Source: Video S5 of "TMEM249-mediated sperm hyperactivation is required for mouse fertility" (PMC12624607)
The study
The authors delete Tmem249 in mice with CRISPR/Cas9 and examine male fertility, sperm production, sperm movement, and the CatSper calcium channel of the sperm tail, of which TMEM249 has been proposed to be a component.

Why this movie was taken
It is one of four movies (Videos S3–6) of sperm whose heads are tethered to the bottom of the dish or coverslip, so that the beat of the flagellum (tail) can be followed. The set covers Tmem249+/+ and Tmem249−/− sperm at 10 min and 90 min of incubation under capacitating conditions. The caption gives only the video number and the frames carry no label, so the genotype and time point of this one are unsure. Single panel, greyscale transmitted-light image; no fluorescent marker is mentioned. The paper gives 200 frames per second for these recordings, so 86 frames would be about 0.4 s if none were dropped; no clock or scale bar is printed.

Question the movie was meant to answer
How does the flagellum of each tethered sperm bend over time, and which parts of its length move?

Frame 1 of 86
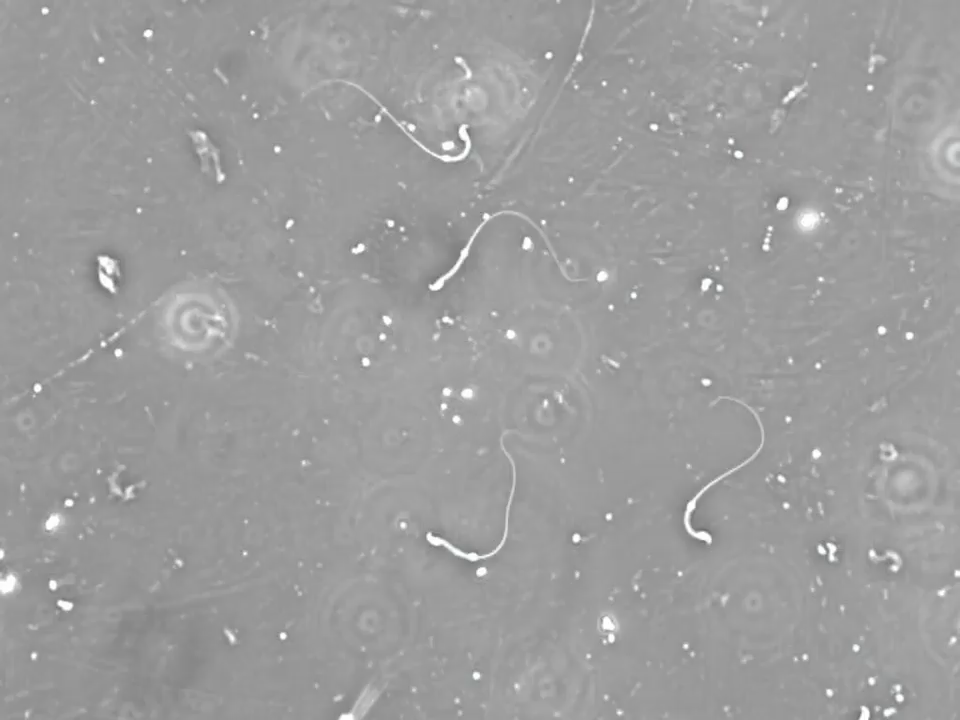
Each cell is a mouse sperm whose head is stuck to the surface, leaving the flagellum to spend its force on bending rather than swimming. Four sperm show nearly their whole length: a head, a thick midpiece wrapped in mitochondria, and a long, thin principal piece, with a small swelling at the junction that is probably the annulus region or a remnant of the cytoplasmic droplet. Along the tail, dyneins slide the microtubule doublets of the axoneme, and switching activity between its opposite sides makes bends that normally travel toward the tip. From other work, CatSper sits in the principal piece and admits calcium during capacitation, driving the deep, asymmetric bends of hyperactivation. Deleting Tmem249 tests whether that control needs this protein.

Here the flagella hold different shapes. Two midpieces are strongly curved, with the tail beyond bending the opposite way in an S; the other two are straighter, with the main bend in the principal piece just past the junction. Such opposed bends fit active beating caught at different phases, but a stiff or stalled tail could also be curved, so one frame cannot settle motility, genotype or incubation time. Some tips fade, probably lying out of focus.

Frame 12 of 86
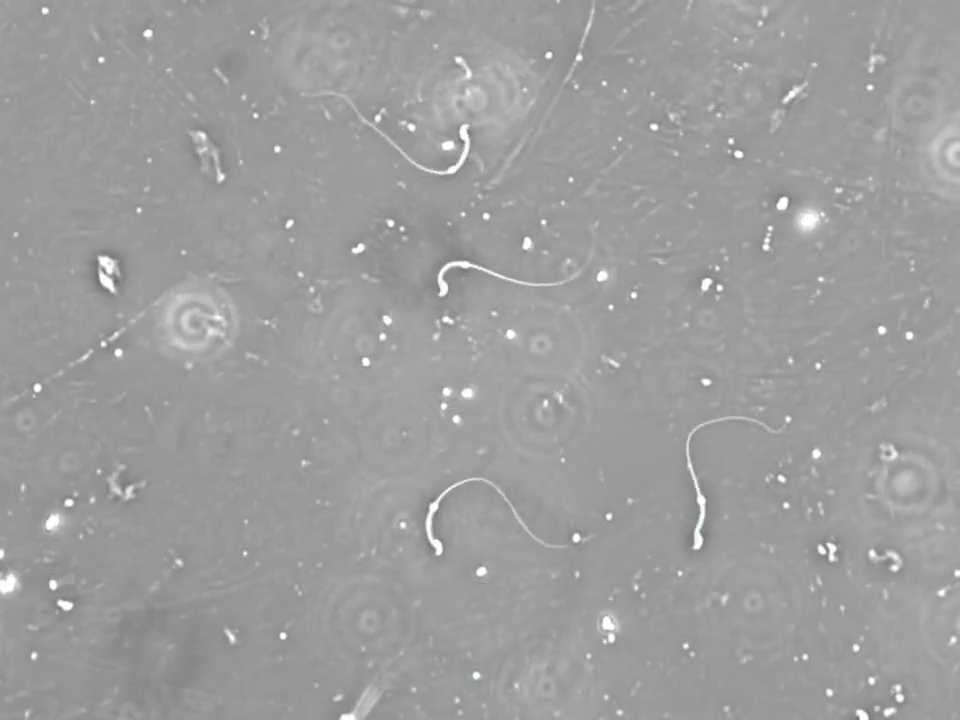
All four flagella are beating along their whole length, which rules out the stalled or rigid tails the first frame left open. Each midpiece reverses its curvature, and the bend then runs through the principal piece to the tip while an opposite bend forms behind it. This probably reflects dynein activity switching between the two sides of the axoneme, with each switch passed toward the tip. The heads stay attached and mostly just pivot.

The cells keep different rhythms. Three return to nearly their starting shape within about 7 to 9 frames. At 200 frames per second that would be over 20 beats per second, well above the roughly 3–9 reported for free-swimming mouse sperm [PMC4354980], so the clip probably leaves out camera frames and I will count cycles in frames. The lower-left sperm is slower: its first bend takes most of the interval to reach the tip, and its midpiece still holds the reversed curve.

In other work, CatSperζ-deficient sperm have a stiff proximal tail and after 90 min under capacitating conditions beat only near the tip [PMC5362262]. These midpieces bend freely, but early mutant sperm might too, so genotype and time stay open.

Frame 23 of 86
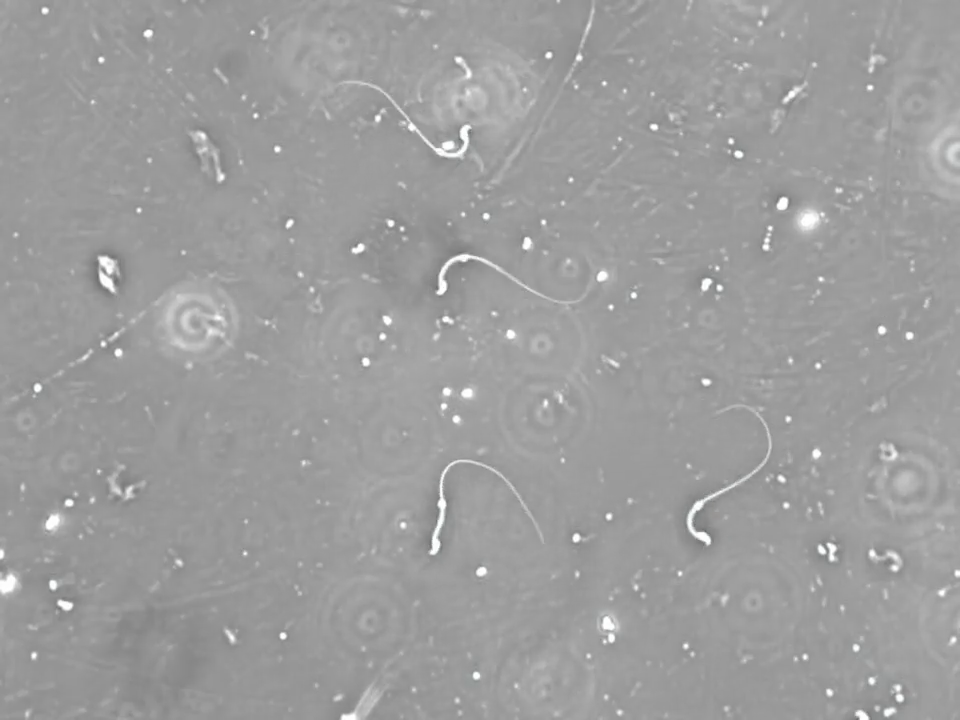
Three flagella keep switching bending direction from the midpiece outward, while the lower-left sperm lingers on one side of its beat. Its midpiece stays curved for most of the interval as the older, opposite bend runs off the tip. Only late does the midpiece straighten, while the bend past the junction tightens and draws the tail inward, so the delayed reversal is now starting. This flagellum is slow rather than locked. Its axoneme probably keeps one side's dyneins dominant for longer. High calcium can favour such one-sided bending, but low ATP or the tether could also slow a beat.

The right-hand sperm twice swings its midpiece from nearly straight to tightly curled, about 7 frames apart, and the bend travels along the principal piece each time. The upper sperm also lingers: its midpiece keeps a gentle arch from about frame 14 to 21 while small bends still run along the outer tail, then hooks the other way, about 13 frames after its last hook. Its distal axoneme therefore keeps beating while its midpiece holds one curve. The central sperm repeats a shallow shape about every 3 frames (14, 17, 20) before it hooks deeply at 22. Steps that large leave part of each of its bends unseen.

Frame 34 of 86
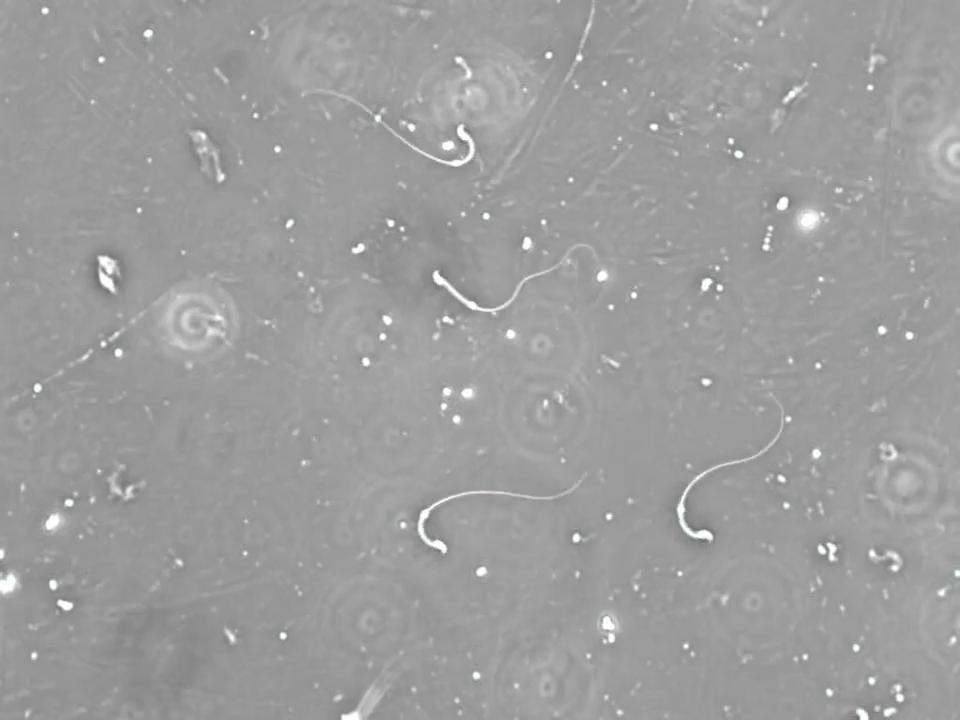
The lower-left flagellum completes its delayed reversal, about 25 frames after the one that opened the movie, showing that its axoneme can switch sides throughout. The switch is quick: within about 4 frames its midpiece swings across, and the new bend sweeps up the principal piece, folding the tail almost into a hairpin. That bend then takes about 7 more frames to near the tip while the midpiece curls back to the side it held before. One side of the beat is therefore brief and the other prolonged. Such deep, slow bending resembles hyperactivation, but one cell cannot show that CatSper is responsible.

The upper and right-hand sperm each swing their midpieces across and back in about 9 frames, so the upper cell has left its lingering arch. The central sperm beats with shallower bends that repeat every 3 frames (25, 28, 31 and 34 match), its midpiece staying on one side throughout. It is therefore much faster than its neighbours, though at three views per cycle its true rate could still be misread. Every midpiece still bends, with no sign of proximal stiffness.

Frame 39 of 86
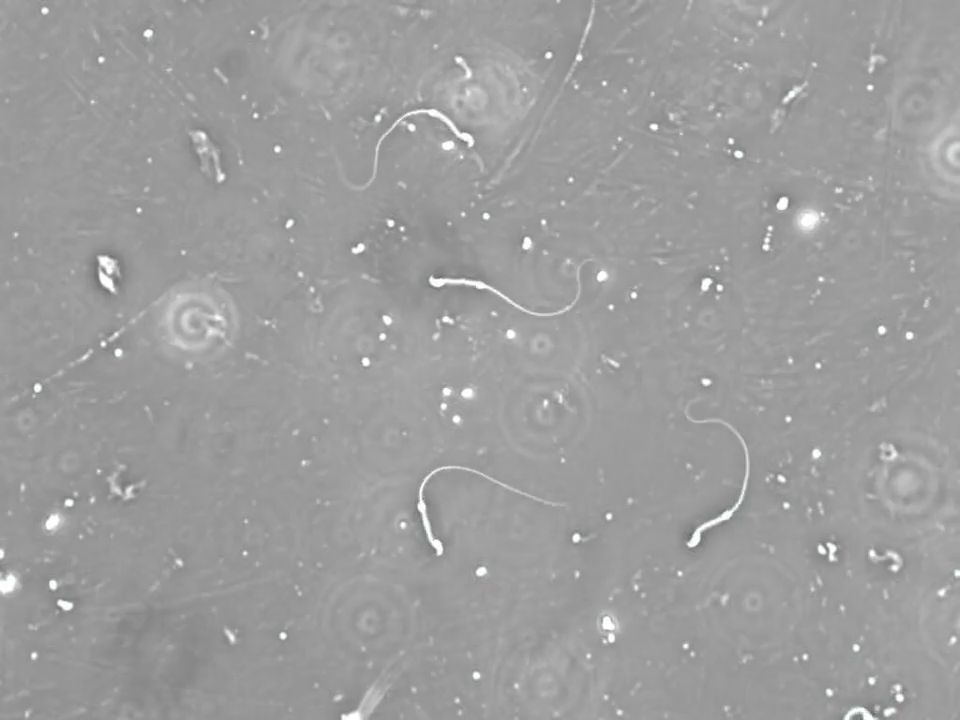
The lower-left flagellum is again in the prolonged side of its beat, so its lopsided rhythm repeats from cycle to cycle. Its midpiece uncurls only gradually as the bend moves past the junction and the older, opposite bend runs off the tip. It now most resembles the shape it held about 17 frames ago, just before its last rapid switch. That suggests a cycle near 17 frames, shorter than its first, with the next reversal perhaps close. One side's dyneins probably give way slowly here.

The right-hand axoneme switches sides faster. Its midpiece goes from tightly curled to straight to slightly reversed within about 3 frames, while the original bend reaches near the tip in 5. The upper sperm makes a similar reversal. The central sperm's shallow bends still recur about every 3 frames, with 36 and 37 repeating 33 and 34, then slow slightly as 39 returns to the shape of 35. The differing rhythms therefore persist with proximal bending intact, and genotype remains unknown.

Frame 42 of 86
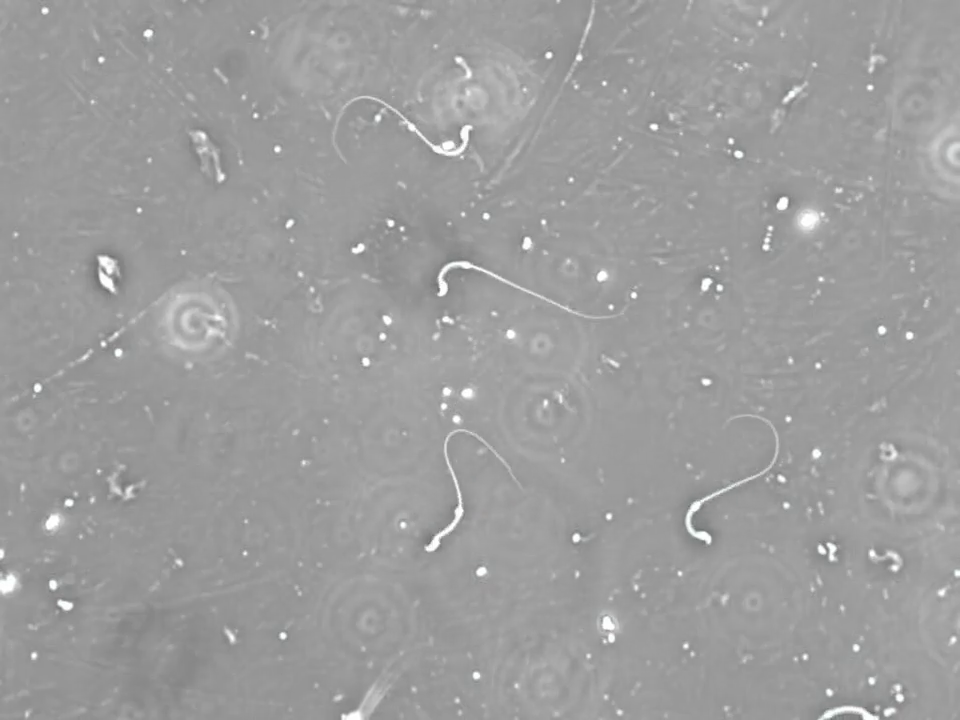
The lower-left axoneme now makes the reversal expected from its last cycle, supporting a cycle of about 17 frames. Over 3 frames its midpiece goes from leaning one way, through upright, to curving the other way. The opposite bend in the principal piece sharpens and moves outward, folding the tail back again. The regular return of this brief swing suggests a built-in lopsided rhythm rather than a chance pause.

The other three sperm swing their midpieces over mostly within one frame, then only deepen the curl slowly while the preceding bend moves toward the tip. Dyneins on one side probably take over abruptly, then the curl grows until elastic resistance and drag balance them; a dropped frame could exaggerate the jump.

The central sperm leaves its run of quick, shallow bends and makes one deep hook that it holds for three frames. The lower-left tail keeps moving over the same frames, so the hold is real rather than a repeated image. This axoneme thus alternates between fast shallow beating and slower, deeper bends. All four midpieces remain flexible, which still does not identify genotype or incubation time.

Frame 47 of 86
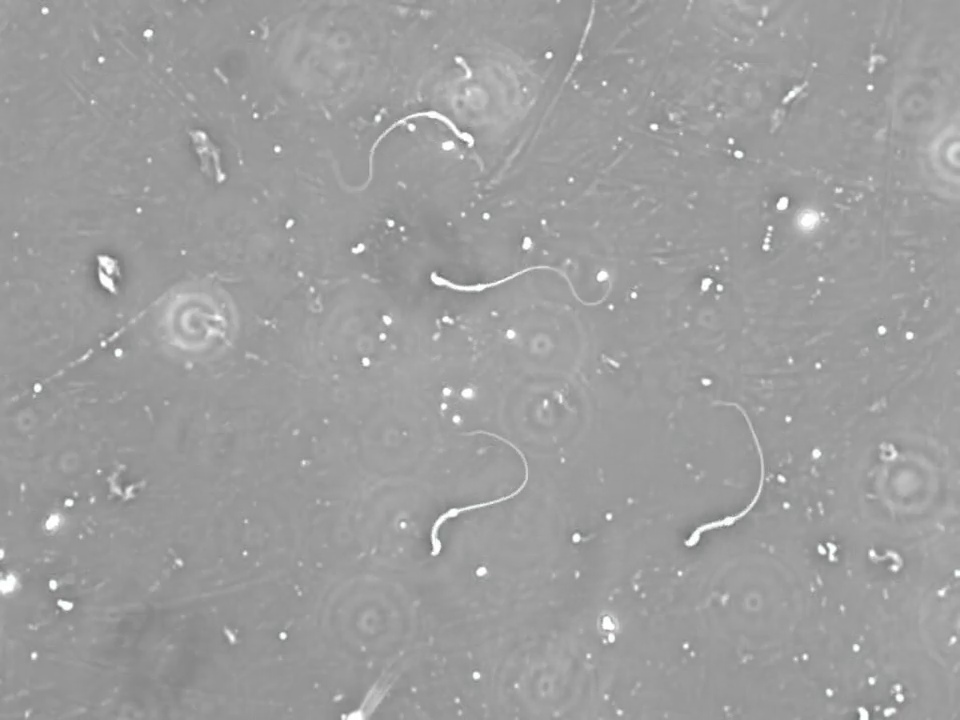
The lower-left axoneme finishes the brief side of its beat and returns to the prolonged one, repeating the lopsided cycle. Its midpiece stays reversed through frame 45, then curls back by 47, while the reversal bend opens from a hairpin into a broad arc that moves toward the tip. The right-hand flagellum is lopsided too: its midpiece curls tightly one way but reverses only shallowly before starting back. The upper sperm reverses its midpiece fully.

The central sperm now carries three alternating bends, having started a weak bend just past the junction in frame 46 that is already farther out in 47. Its dyneins probably switched before the midpiece could curl deeply.

All four cells jump between frames 43 and 44, then move by more ordinary amounts. Because they beat independently, frames are probably missing there, so my abrupt dynein takeover is doubtful, and any beat rate worked out at 200 frames per second would be too high. No proximal stiffness appears.

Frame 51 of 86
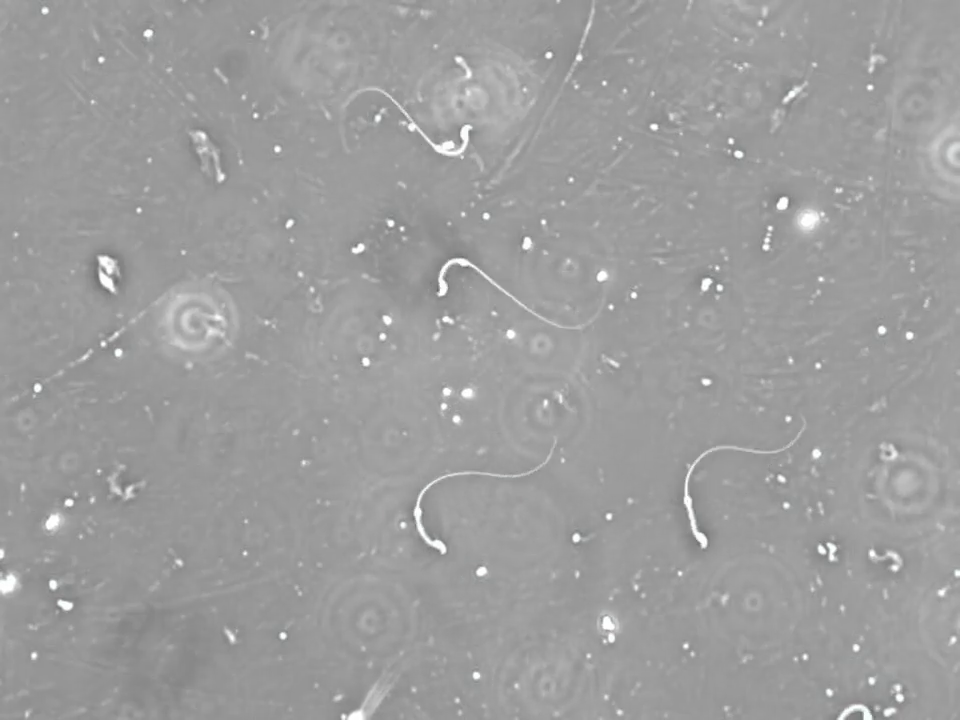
The flagella keep passing bends from midpiece to tip, but they are at different points in the cycle. The lower-left axoneme is again in its prolonged side: its midpiece curls tightly and holds through frames 49–50, then the bend spreads past the junction by 51 while the older bend nears the tip. The right-hand sperm goes through the same sequence faster, from slightly reversed to tightly curled and then nearly straight, its bend now in the proximal principal piece.

The upper and central axonemes switch sides at frame 49, and both midpieces then tighten into hooks. The central cell's weak bend is only a slight kink by 48 and has gone from mid-tail by 49, where one deep opposite bend fills the principal piece. It may have been overtaken, or simply carried out to the tip, where a small bend of the same sense remains.

All four cells move little between 49 and 50, another sign that the frames are unevenly spaced, which makes absolute rates and apparent holds unreliable. Midpieces remain flexible; genotype remains open.

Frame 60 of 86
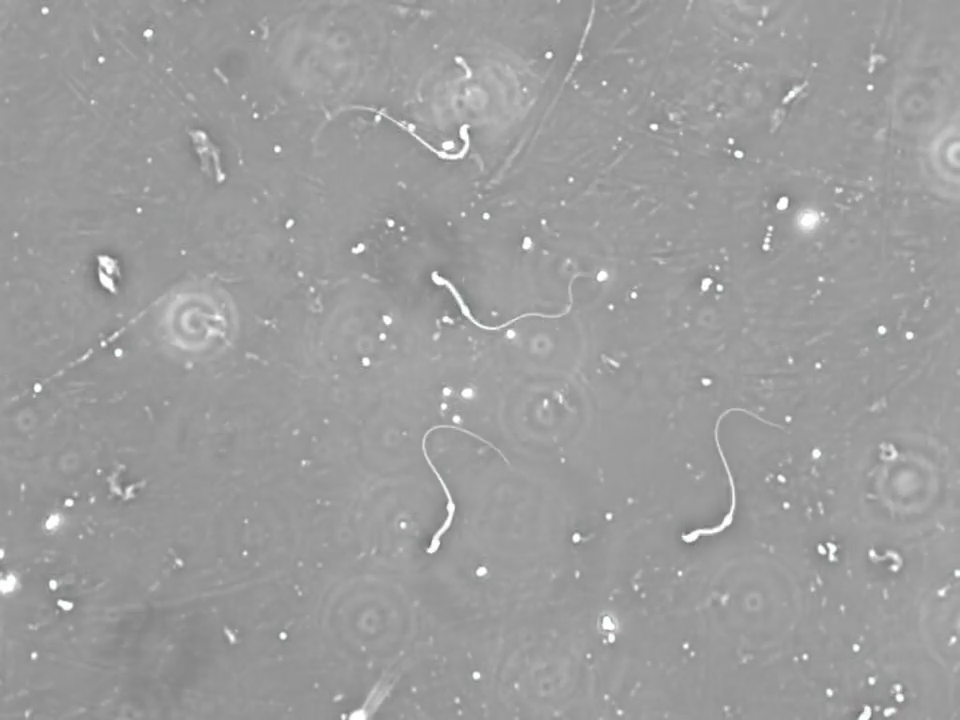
The lower-left axoneme holds one side of its beat and then switches again, so its slow, lopsided cycle persists. Its midpiece stays curled through frame 55 while the older bend runs off the tip. The midpiece straightens by 57–59 and reverses at 60, as the bend ahead of it folds the principal piece back. This comes about 18 frames after the reversed shape at 42, close to its earlier cycle.

The other three cells repeat faster: about 9 frames in the upper sperm, 7 in the right-hand one and 6 in the central one. The central midpiece does not regain its tight hook at 57, yet a bend still travels outward. Dynein switching probably continues there while bend depth varies between cycles.

From 59 to 60 the two lower tails swing strongly while the upper and central ones change little, so this reversal needs no missing frame to explain it, though absolute rates stay uncertain. Midpieces remain flexible, leaving genotype unresolved.

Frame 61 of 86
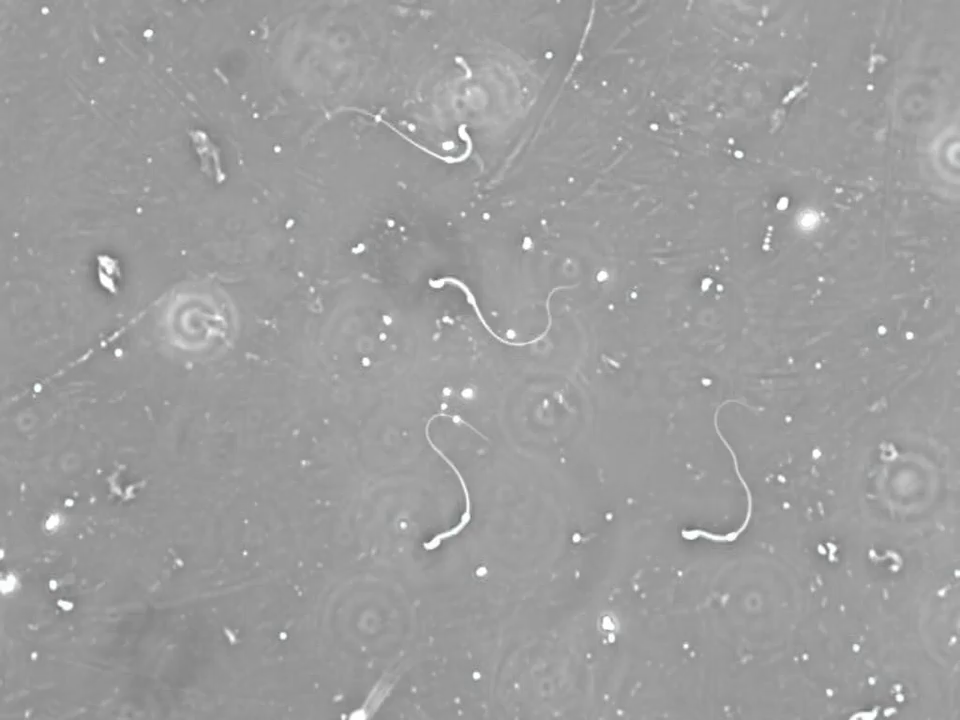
The axonemes of the two lower sperm pass a new bend from the midpiece into the principal piece. In the lower-left cell, the reversal seen at 60 spreads past the junction, the midpiece leans farther over, and the hairpin ahead moves outward, leaving a shorter stretch of tail beyond it. This is its quick phase again. The right-hand flagellum does much the same, so the two match in shape for now, probably by chance given their different rhythms.

The central midpiece arches from nearly straight toward its hook. Farther out, the bend just past the junction deepens and moves into the mid principal piece, and the shallow bend that lay beyond it is no longer there. The simplest reading is that each bend has stepped toward the tip, which still carries a small bend of the shallow one's sense, while the outermost bend ran off the end. Two neighbouring bends could instead have merged, but one frame step is too coarse to tell.

The upper sperm mostly keeps its curl as its outer bend nears the tip. Proximal flexibility persists, leaving genotype open.

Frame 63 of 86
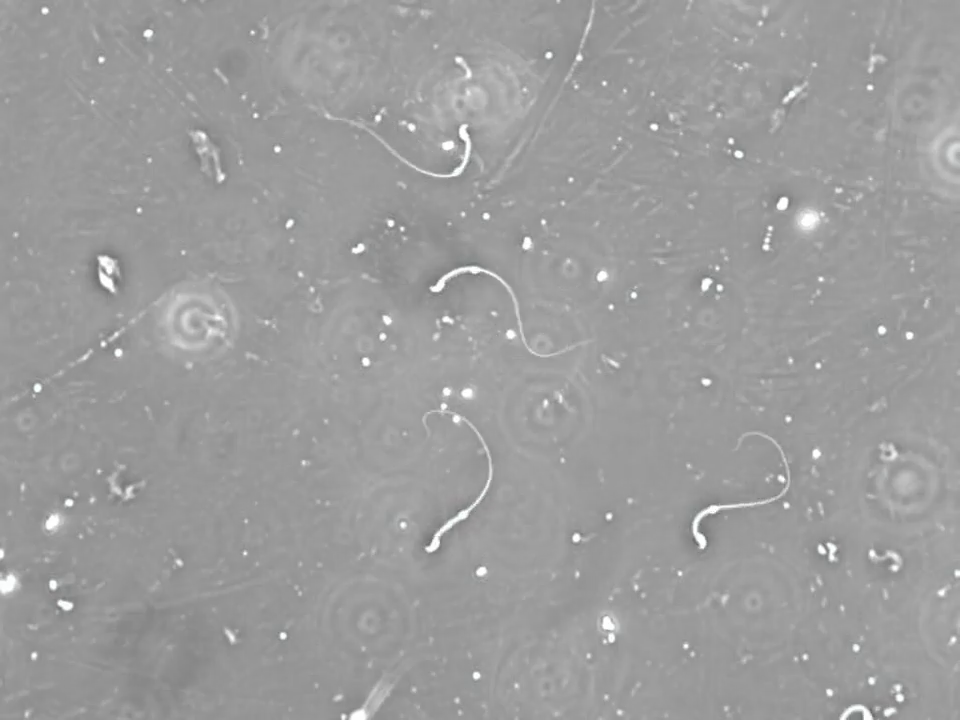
The bends that matched in the two lower sperm at frame 61 now separate, because the right-hand axoneme switches sides first. By frame 62 its midpiece has reversed, swinging the tethered head around, and by 63 the reversal has tightened into a hook. The bend ahead moves outward along the principal piece, and the older opposite bend leaves the tip. The lower-left midpiece only straightens as its hairpin opens into a broad arc, so its switch back is still pending. This supports chance alignment at 61: each flagellum probably times its own dynein switching.

The central midpiece completes its hook at 62, and the bend then spreads past the junction. The upper sperm's curl moves outward in the same way as its midpiece unbends. In both cells, the proximal tail relaxes while the principal piece takes up the bend, showing active propagation without a rigid midpiece. The larger change from 61 to 62 in the two lower cells may include unseen motion, and genotype remains open.

